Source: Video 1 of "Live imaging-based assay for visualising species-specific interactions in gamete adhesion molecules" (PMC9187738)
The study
The authors express gamete proteins in cultured BHK (baby hamster kidney) cells, a motile line chosen because its cells often touch but do not spontaneously adhere or fuse with each other, and film what happens between cells. They first adapt an existing cell fusion assay to live imaging, then use a similar approach for adhesion molecules.

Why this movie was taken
It belongs to the fusion assay part. Cells were co-transfected with plasmids for Arabidopsis GCS1/HAP2, a sperm membrane fusogen, and for red fluorescent protein (magenta, marks transfected cells; only a minority of cells are labelled). Expression was switched on with mifepristone, and filming began about 3-4 h later. Single panel; the grey image appears to be transmitted light (not stated). Spinning disk confocal, 10x objective, one frame every 6 min for 12 h; the printed clock is h:min from the start of observation (00:06 to 12:00). No scale bar is visible in the frames shown.

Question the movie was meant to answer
How do GCS1-expressing cells behave over time, including when they meet other cells, and can live imaging show whether or not they fuse?

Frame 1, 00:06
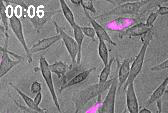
The system is a sparse culture of BHK fibroblasts, motile cells that crawl by extending and retracting actin-driven protrusions and normally touch without fusing. A minority were co-transfected with RFP and Arabidopsis GCS1/HAP2, which plant sperm need to fuse with the egg and central cell. GCS1 resembles class II viral fusogens, which insert into a facing membrane and refold to pull two bilayers together. RFP reports cytoplasm and probable GCS1 expression, but not where GCS1 sits or whether it is active. If two cells fuse, their cytoplasms should join, so RFP should spread into an unlabelled partner, or two labelled cells should become one body with several nuclei. Other work in BHK cells suggests fusion is efficient only when both partners carry HAP2, so contacts with unlabelled neighbours may often be unproductive.

Now, some hours after mifepristone induction, the cells are mostly spindle-shaped and spread, with tapered tips overlapping neighbours in chains, so contact is already common. One labelled cell lies whole in view, its RFP dimmer over a central area that is probably the nucleus. Another is cut off at the field's edge, and a third shows only weakly. RFP stays confined to individual cells, with no clear sign of fusion yet.

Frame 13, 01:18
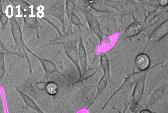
Over this hour the whole labelled cell crawls into a group of unlabelled neighbours and touches them without visibly fusing. It turns from lying lengthwise to oblique, bending around its RFP-poor central area, probably the nucleus, as actin protrusions and rear contraction presumably pull it along. From about 00:30 one end lies against an oval cell, and by 01:06 the other reaches a spindle-shaped cell. Both neighbours stay free of RFP, although a wide fusion pore should let this soluble protein across within minutes. Missing GCS1 on the partner, or too little active GCS1 at the surface, could explain this; a very small pore or brief contact cannot be excluded.

Two unlabelled cells round up abruptly between 01:06 and 01:18, probably entering mitosis, though detachment or death could look similar. Another labelled cell extends a narrow process in from the field's edge, while the lower one withdraws toward it, so the labelled cells remain far apart and GCS1-to-GCS1 contact is still untested here.

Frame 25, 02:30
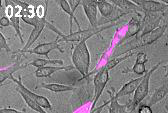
The labelled cell passes through mitosis here and cleaves within about 12 minutes, so its RFP is shared between two daughters rather than passed to a partner by fusion. By 01:42 its RFP-poor centre has filled in, as expected if the nuclear envelope breaks down, although thickening could also hide the nucleus. By 01:48 it has pulled in to a smooth ball, and at 02:00 the ball has pinched into two equal round lobes, as a cytokinetic furrow would make, with RFP beads along the thin processes beyond them. The lobes then respread and pull apart, and by 02:30 a thin waist joins them, probably an intercellular bridge. Retraction and respreading of one cell would not make two equal spheres, so GCS1 expression, if present, does not block division.

One unlabelled cell that had rounded is a pair by 01:24, supporting mitosis; the other respreads, which argues against death. The labelled lobes touch unlabelled cells at both ends, yet these stay RFP-free. Sister daughters should both inherit GCS1, so if they separate, any re-contact would be a better fusion test.

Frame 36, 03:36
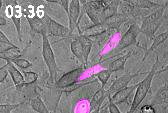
The two labelled daughters move apart until no RFP joins them, so cytokinesis looks nearly or fully complete. Their waist thins to a faint RFP thread by 03:00, and from 03:06 a gap about as wide as a nucleus separates two labelled bodies and persists. Opposed crawling probably stretches the intercellular bridge until abscission or rupture, although fine processes still point across the gap and a strand too thin to hold visible RFP could persist. The upper daughter shows an RFP-poor centre from 03:06 to 03:24, consistent with a re-formed nucleus that excludes much of the RFP.

Both daughters lie against unlabelled cells, the lower one apparently overlapping a broad neighbour, yet none of these gains RFP, so contact again brings no visible cytoplasmic mixing. The third labelled cell sends a process toward the lower daughter between 02:54 and 03:24, then pulls it back and is a compact oval by 03:36, possibly preparing to divide or simply retracting. No clear contact between them is resolved, so fusion between two probable GCS1 expressers remains untested.

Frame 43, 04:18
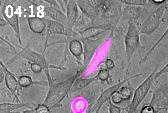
The two labelled daughters merge into one RFP-filled body, the movie's first strong candidate for fusion, and it happens between two probable GCS1 expressers about 1.8 h after the mother cell cleaved. A thin process already runs from the upper daughter toward its sister at 03:42. By 03:48 RFP bridges the gap, at 03:54 only a narrow constriction remains, and by 04:06 the RFP is continuous, shortening into a single spindle by 04:18. The merged body covers the same area as the two daughters together did, which argues against one simply stacking on the other. GCS1 on both membranes could have opened a pore that widened as the cortex remodelled. In BHK cells given other fusogens, fusion typically occurs between sisters, several hours after cytokinesis (PMC9671554). However, two nuclei are not resolved here, and an unresolved bridge could have let cytokinesis regress.

Unlabelled neighbours round up beside the merging cells, and one farther away becomes a pair by 04:12, probably by mitosis. All stay RFP-free despite contact, so any fusion appears selective. The third labelled cell remains rounded and undivided.

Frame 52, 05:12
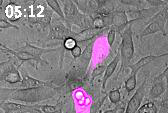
The merged labelled body behaves as one crawling cell for almost an hour, which fits fusion better than two sisters briefly overlapping. It stays a single RFP-filled spindle until about 04:42, then widens at its upper end and draws the lower end into a thin tail by 05:06. That shape suggests one actin-rich front and one contracting rear, so the two cytoskeletons may now act together. Two nuclei are still not resolved, and sisters reunited through failed cytokinesis would look the same.

The rounded unlabelled cells beside it respread by 05:06 into slender RFP-free cells, probably daughters, so close contact still transfers no visible RFP. Other unlabelled cells become pairs by 04:30, 04:36 and 04:54, showing that the culture keeps proliferating.

The third labelled cell stays round until 04:54, then becomes lobed by 05:06, with RFP reaching the field's edge by 05:12. Late division with blebbing, early death, or contact or fusion with an unseen labelled cell could explain this.

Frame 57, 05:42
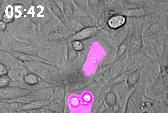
The merged labelled body stays a single cell and seems to reverse its polarity, as a crawling fibroblast can. Its thin tail shortens and thickens from 05:24, becoming a broad, blunt, RFP-filled end by 05:36, while the wide upper end draws back and narrows. Cytoplasm has probably flowed into a new front as contraction relaxed there. Half an hour more without separation weakens simple overlap, but fusion and failed cytokinesis still look alike. A small unlabelled spindle cell stays against the lower end and gains no RFP.

The third labelled cell breaks up into several unequal, bright-centred spheres rather than two daughters: a cluster of three or four at 05:18, then two large ones with smaller ones between them at 05:36 to 05:42, all rimmed by RFP and joined to a broad RFP-filled region at the field's edge. Large blebs or vacuoles fit this better than a clean division, although a late or abnormal mitosis, dying cells or fusing cells remain possible. A gap still separates them from the merged body.

Farther up, an unlabelled cell rounds up between 05:36 and 05:42, probably entering mitosis.

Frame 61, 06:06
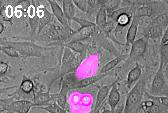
The merged labelled body pulls in its upper end and contracts into a compact wedge by 06:06, with its bulk nearer the other labelled cells. Its rear probably contracts while the lower end holds its adhesions. A narrow cleft along one side at 05:48 has disappeared by 06:00, so it does not show the sisters separating. No nuclei are resolved, leaving fusion and failed cytokinesis equally open. An RFP-free spindle cell now lies in the gap between the two labelled groups, so they still do not visibly touch.

The two rounded bodies of the third labelled cell stay round and attached to the broad RFP-filled region. The first labelled cell's daughters began spreading sooner, so late division now looks less certain; dying cells or rounded cells lying on a labelled one are possible.

Farther up, the rounded unlabelled cell splits by 05:48; one product flattens by 06:00 while the other stays round. This is probably mitosis, although the split came unusually soon after rounding. Another unlabelled cell, to the left of the merged body, rounds up by 06:06.

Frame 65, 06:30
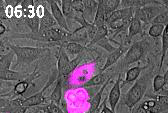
The merged labelled body respreads, and two separate RFP-poor patches appear inside it, the first sign that it probably holds two nuclei. From its compact wedge it lengthens into an oblique spindle by 06:18, when the lower patch becomes distinct; the second is clear by 06:30. Each is roughly as wide as the RFP-poor nuclear area the cell showed before it divided, and in transmitted light the region holds dark dots like the nucleoli of unlabelled neighbours. Thinning of the cell probably lets the nuclei show, as thick cytoplasm had hidden them. Vacuoles or granules could look similar, and the darker last frame exaggerates the contrast. Two nuclei favour a true binucleate cell over simple overlap, but do not separate GCS1-driven fusion from failed cytokinesis.

The rounded bodies of the lower labelled group dim at 06:18, brighten again on one side at 06:24 and dim at 06:30, so their bright centres vary with focus or depth and do not report respreading. The unlabelled spindle cell's end withdraws from between the labelled groups, leaving only a narrow gap by 06:30. Contact there could soon test fusion between non-sisters.

The persistently round unlabelled cell farther up vanishes from its place between 06:24 and 06:30, having either flattened or detached.

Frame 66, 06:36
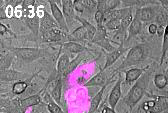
The merged labelled body reaches the lower labelled group, giving the movie its first apparent contact between probable GCS1 expressers that are not known to be sisters. Its lower end extends across the narrow gap within six minutes, probably by actin-driven spreading, and RFP now runs without a break between the two, most broadly on the side away from the unlabelled spindle cell, whose tip still wedges into the junction. If GCS1 is active on both membranes, this is where a fusion pore could open. However, both sides were already full of RFP, so its continuity cannot separate fusion from close apposition or overlap. Lasting union, or the two bodies remodelling together, would be better evidence.

The two RFP-poor patches persist in this brighter frame, so they are real structures; their width and dark, nucleolus-like dots make two nuclei the likeliest reading. The unlabelled spindle cell stays RFP-free.

Far from the contact, a rounded unlabelled cell becomes a pair, probably by mitosis, and another labelled cell enters at the field's lower edge.

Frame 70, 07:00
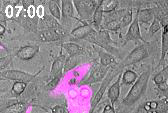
The merged labelled body pushes out a new front while staying joined to the lower labelled group, so their contact has now lasted 24 minutes without clear proof of fusion. From 06:48 a thin, dimmer RFP-filled sheet spreads sideways past an unlabelled neighbour, reaching well beyond the junction by 07:00, probably as a lamellipodium driven by actin polymerisation. The upper end narrows meanwhile, as if cytoplasm shifts toward the new front. A fused cell could do this, but so could a separate cell crawling over the group. The two RFP-poor patches sharpen as the body thins and stay side by side, as two nuclei in one cell would.

The two lower rounded bodies, indistinct at 06:36, show crisp rims and bright centres again by 07:00. Spheres that persist this long without spreading fit large blebs or vacuoles, dying cells, or rounded cells lying on a labelled one better than newly divided daughters.

Among the unlabelled cells, one rounded cell becomes a pair by 06:42 and another rounds up by 06:54, so probable divisions continue. The neighbours touching the labelled cells stay RFP-free.

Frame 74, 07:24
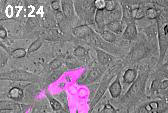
The merged labelled body keeps advancing away from the lower labelled group, yet stays tethered to it, so their contact has lasted about 48 minutes and still does not prove fusion. Its thin sheet fills with RFP into a blunt front by 07:12, probably as cytoplasm flows in behind actin-driven spreading, while the junction narrows to a neck over the left rounded body. This could be a cytoplasmic bridge or merely adhesion. The two RFP-poor patches travel with the body and keep their size and spacing, which supports two nuclei carried inside it.

A cleft opens in the lower group from 07:12, leaving two arms, each capped by a rounded body. Two cells lying side by side now seem more likely than one broad cell, though one cell with two processes remains possible.

Beyond the front, faint RFP strengthens from 07:12 across a narrow gap, probably a process from the labelled cell at the field's edge or a thin extension of the front.

Three unlabelled cells become pairs, probably by mitosis; touching neighbours remain RFP-free.

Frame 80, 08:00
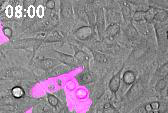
The merged labelled body keeps crawling away from the lower labelled group without letting go, so their contact has lasted about 84 minutes. The faint RFP ahead of it joins its front by 07:30 and fills into a broad, blunt end by 08:00, so I now read it as a thin extension of this cell. Actin probably pushed out a thin sheet, into which cytoplasm then flowed; a dark line across it until 07:48 is probably an unlabelled cell's process. The two RFP-poor patches travel with the body, and by 08:00 the leading one shows a round outline with dark dots, much like the nuclei of unlabelled neighbours, so two nuclei in one labelled body is now my preferred reading.

In the lower group, the cleft shortens and nearly closes by 08:00, weakening my case for two side-by-side cells. Retraction of two processes or fusion could explain this, and shared RFP cannot tell.

Another labelled cell enters from 07:36 against an unlabelled cell, which stays RFP-free. Ahead of the front, the unlabelled cell that has stayed round since about 06:06 tightens into a bright sphere. Nearly two hours without division, when the labelled cell rounded and cleaved within about 12 minutes, makes loose attachment or mitotic arrest likelier than ordinary mitosis. Earlier pairs respread.

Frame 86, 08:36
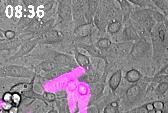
The merged labelled body stops advancing and pulls its blunt front back, becoming a shorter, thicker spindle by 08:36, probably as actomyosin contraction overtakes actin-driven spreading. Its RFP-poor patches grow shallow from 08:12 and are lost by 08:36, as expected if thickening cytoplasm hides nuclei again, so their loss does not count against two nuclei.

Below it, the cleft reopens at 08:24 and by 08:30 extends up between the two rounded bodies, leaving the right arm almost free. That revives my reading of two side-by-side cells and argues against wide fusion there, although they could join out of view. The left arm stays attached to the merged body, now two hours after first contact, so fusion remains unresolved only at that junction.

The bright unlabelled sphere respreads from 08:18 without visibly dividing, so death looks unlikely. Several bright round cells gather beside it and a labelled cell at the field's edge, possibly newly divided or loosely attached; neighbours touching labelled cells show no clear RFP gain.

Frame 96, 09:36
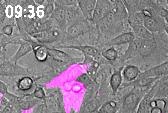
The merged labelled body reverses polarity again, turning its blunt former front into a tail. That lower end tapers to a point by 09:24, while the opposite end broadens and sends a thin RFP-filled process past an unlabelled neighbour from 08:54. Contraction behind and actin-driven spreading ahead probably move cytoplasm across. The neighbour's body shows no clear RFP gain, so this looks like extension alongside it rather than transfer.

The junction with the lower group has now held for three hours, but with RFP on both sides, fusion and firm adhesion remain indistinguishable. The cleft below shrinks by 08:54 to a notch and stays so, which undercuts my argument against wide fusion there; fusion, overlap or one cell refilling its gap could explain it.

A granular unlabelled cell rounds up at 08:42, presses against the tapering end until about 09:12, then moves away RFP-free and undivided, trailing a process, so it is probably loosely attached. The former bright sphere, which had flattened by 08:36, rounds again by 09:06 without dividing, so it too may be poorly attached rather than in mitosis. The cluster of round cells disperses.

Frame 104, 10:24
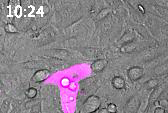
The merged labelled body and the lower labelled group now share a three-armed outline, as a syncytium might, but two crossed, adhering cells would look the same. Their contact has lasted nearly four hours. The lower column narrows and its notch closes within view by 10:24, so either two arms have joined or one cell has drawn in its edges. With RFP already strong on both sides, it cannot show whether cytoplasm passes between them.

The body's pointed tail retracts to a blunt edge by 10:00, then tapers again by 10:24, while the opposite end broadens after 10:06, probably through alternating contraction and actin-driven spreading. One RFP-poor patch reappears from 10:06, still shallow, and may be a nucleus showing again as the body spreads. A small bright bead also travels down the right side of the column from 10:06, which suits vesicles or vacuoles in the lower group.

Oval unlabelled cells press against both ends by 10:24 and remain RFP-free, so visible transfer to unlabelled neighbours is still absent. The left one elongates from a sphere without dividing, which makes loose attachment or respreading likelier than mitosis.

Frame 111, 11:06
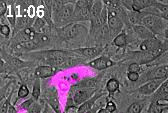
The lower column shrinks to a thin tail while staying joined to the merged labelled body, so the two now look like one polarised cell, which suggests fusion between non-sisters without showing it. The tail thins mainly between 10:42 and 11:06, losing nearly half its visible RFP area, while the upper body bends into a crescent whose right end extends. The upper body's area does not grow meanwhile, so a flow of tail cytoplasm into it is not shown; the body may have thickened, or part of the lower group may have withdrawn out of view or beneath it.

The two rounded bodies give way to one oval by 10:48, which fades by 11:06. They may have coalesced, or one may have collapsed or become hidden, so large blebs or vacuoles now fit better than my rounded-cell reading. The RFP-poor patch sharpens into a round outline with dark dots, like an unlabelled cell's nucleus; the smaller spots beside it could be vacuoles or parts of a second, unresolved nucleus.

An unlabelled cell rounds up by 10:36 and touches the tail from 10:42 without clear RFP gain. Faint RFP flickers beside the column at 10:48 and 11:06, near the detection limit. Farther away, another cell becomes a pair by 10:54, probably by mitosis. A labelled cell enters at the lower left, apart from the merged body.

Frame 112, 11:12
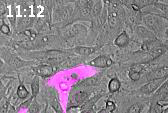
The joined labelled body keeps remodelling as one polarised unit, which modestly strengthens the case for fusion between non-sisters. Its right end extends a thin, dim RFP fringe along an unlabelled neighbour, its left end draws out into a sharper corner, and the tail narrows further while still running continuously into the body. Actin-driven spreading along the upper body, with contraction in the tail, would produce this three-cornered shape, but two tightly adhering cells could still do the same.

The oval's outline shows again though its centre stays dim, so its fading at 11:06 was probably a focus effect, not collapse; a vacuole or one cell lying on another remains possible. The large RFP-poor patch keeps its round outline and dark, nucleolus-like dots and is probably a nucleus; the smaller spots are fainter and do not establish a second one.

The unlabelled cells against the upper body gain no clear RFP. At the lower left, the other labelled cell loses its thin process, probably by retraction, and remains apart from the joined body.

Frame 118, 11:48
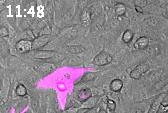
The joined labelled body draws in its tail and now lies almost wholly in view, with no separate lower cell body left, as expected if the lower group has merged into it. It covers about twice the area of the two merged sisters alone, which suits added cytoplasm, although a flatter shape could do the same. The tail ends in a free point by 11:48, while the left corner pushes outward from 11:24 and the right end thins to a faint process, probably as contraction shifts cytoplasm toward a new front. Complete overlap remains possible. The large RFP-poor patch grows shallow from 11:42, as when thickening hid such patches earlier, so this does not argue against a nucleus; the oval persists.

A cell beside the tail carries faint, patchy RFP, clearest at 11:24 to 11:30, and is round by 11:48, so my blanket statement that neighbours lacked RFP needs this exception. Weak expression, uptake of debris or limited transfer could explain it; no bridge is resolved.

An unlabelled cell at the upper left rounds by 11:30 and becomes a pair by 11:36, probably by mitosis. The lower-left labelled cell remains apart.

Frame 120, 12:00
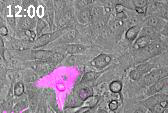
The joined labelled body pulls in its right-hand process within 12 minutes and ends as one compact, three-cornered cell. The process shortens by 11:54 and becomes a blunt shoulder by 12:00, while the left corner and tail hold their places. Adhesion was probably lost at that tip, letting actomyosin contraction return cytoplasm to the body. The RFP-poor patch stays faint in the thickened body and the oval persists, so the final number of nuclei cannot be read.

The faintly labelled round cell beside the tail brightens again, but only to about its earlier faint level, which argues against an open, wide pore; weak expression or uptake of debris fits better. The unlabelled neighbours touching the body remain RFP-free, and a rounded cell at the upper left flattens again, probably respreading after division.

Over 12 hours, probable GCS1 expressers merged and stayed together, first as sisters, in a body that later showed two nucleus-like patches, and then, from 06:36, with the lower group. Fusion is therefore likely but unproven, since both partners already carried RFP.

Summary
BHK fibroblasts crawl by actin-driven spreading and rear contraction, meeting often without visibly fusing. Cells co-transfected with GCS1, a fusogen thought to insert into a facing membrane and refold to draw two bilayers together, carry soluble RFP, which should spread through any wide pore. The whole labelled cell first touched unlabelled neighbours (00:30-01:18) without visible RFP transfer. It then rounded (01:48) and cleaved into two equal lobes by 02:00; its daughters were separated by an RFP-free gap from 03:06. They rejoined at 03:48-04:06 and thereafter crawled as one body, reversing polarity at about 05:24-05:42 and again by 09:24. From 06:18 to about 08:12, while spread thin, this body showed two RFP-poor patches of about nuclear size with nucleolus-like dots. At 06:36 it reached a second labelled group, not known to be its sister. They stayed joined for the remaining 5.4 h, and from 10:42 the lower column narrowed into a tail, leaving one compact three-cornered body at 12:00. Meanwhile unlabelled cells kept forming pairs, probably by mitosis, and the culture grew more crowded.

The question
Largely answered for behaviour, partly for fusion. Labelled cells, presumed to express GCS1, crawl, divide and touch unlabelled cells without clear RFP transfer. With each other they merge lastingly. The sisters' union (03:48-04:18) is the stronger case: the gap closed, the merged body kept the summed area of both cells, so one did not simply climb onto the other, and it later looked binucleate. The authors title the movie bilateral fusion. Failed cytokinesis through an unresolved bridge remains the main alternative. Union with the lower group (06:36-12:00) is likely but weaker, because the column shrank at 10:42-11:06 without the upper body growing. Both partners already held RFP, so colour alone proves neither. The lack of transfer to neighbours fits the finding that Arabidopsis GCS1 fuses cultured cells only when on both membranes (PMC8784728), but GCS1 itself was not imaged. This movie shows no control lacking GCS1.

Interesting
First, sister cells rejoined about 40 min after a gap appeared and 1.8 h after cleavage. In BHK cells given other fusogens, fusions are typically between sisters, several hours after cytokinesis, perhaps because sisters stay close and in the same cell-cycle stage (PMC9671554). GCS1 might do the same, somewhat sooner, or cytokinesis might have regressed. I am confident they merged, and fairly confident the body was binucleate, but not how. Membrane and nuclear markers, with and without GCS1 and with division blocked, would test this.

Second, several unequal rounded bodies appeared in the lower group from about 05:06; two large ones lasted until one oval replaced them by 10:48, which stayed to the end. Their unequal sizes argue against daughters. They could be large vacuoles, blebs, or cells engulfed by or lying on a labelled one; optical sections with membrane, nuclear and lysosomal dyes would decide.

Third, a cell beside the tail carried faint, patchy RFP, wavering from about 11:06 without steady gain. Debris uptake or weak expression seems likelier than a small or transient pore, with low confidence. Mixing RFP-labelled and GFP-labelled GCS1 cells, plus GFP cells lacking GCS1, would distinguish two-way cytoplasmic mixing from uptake.

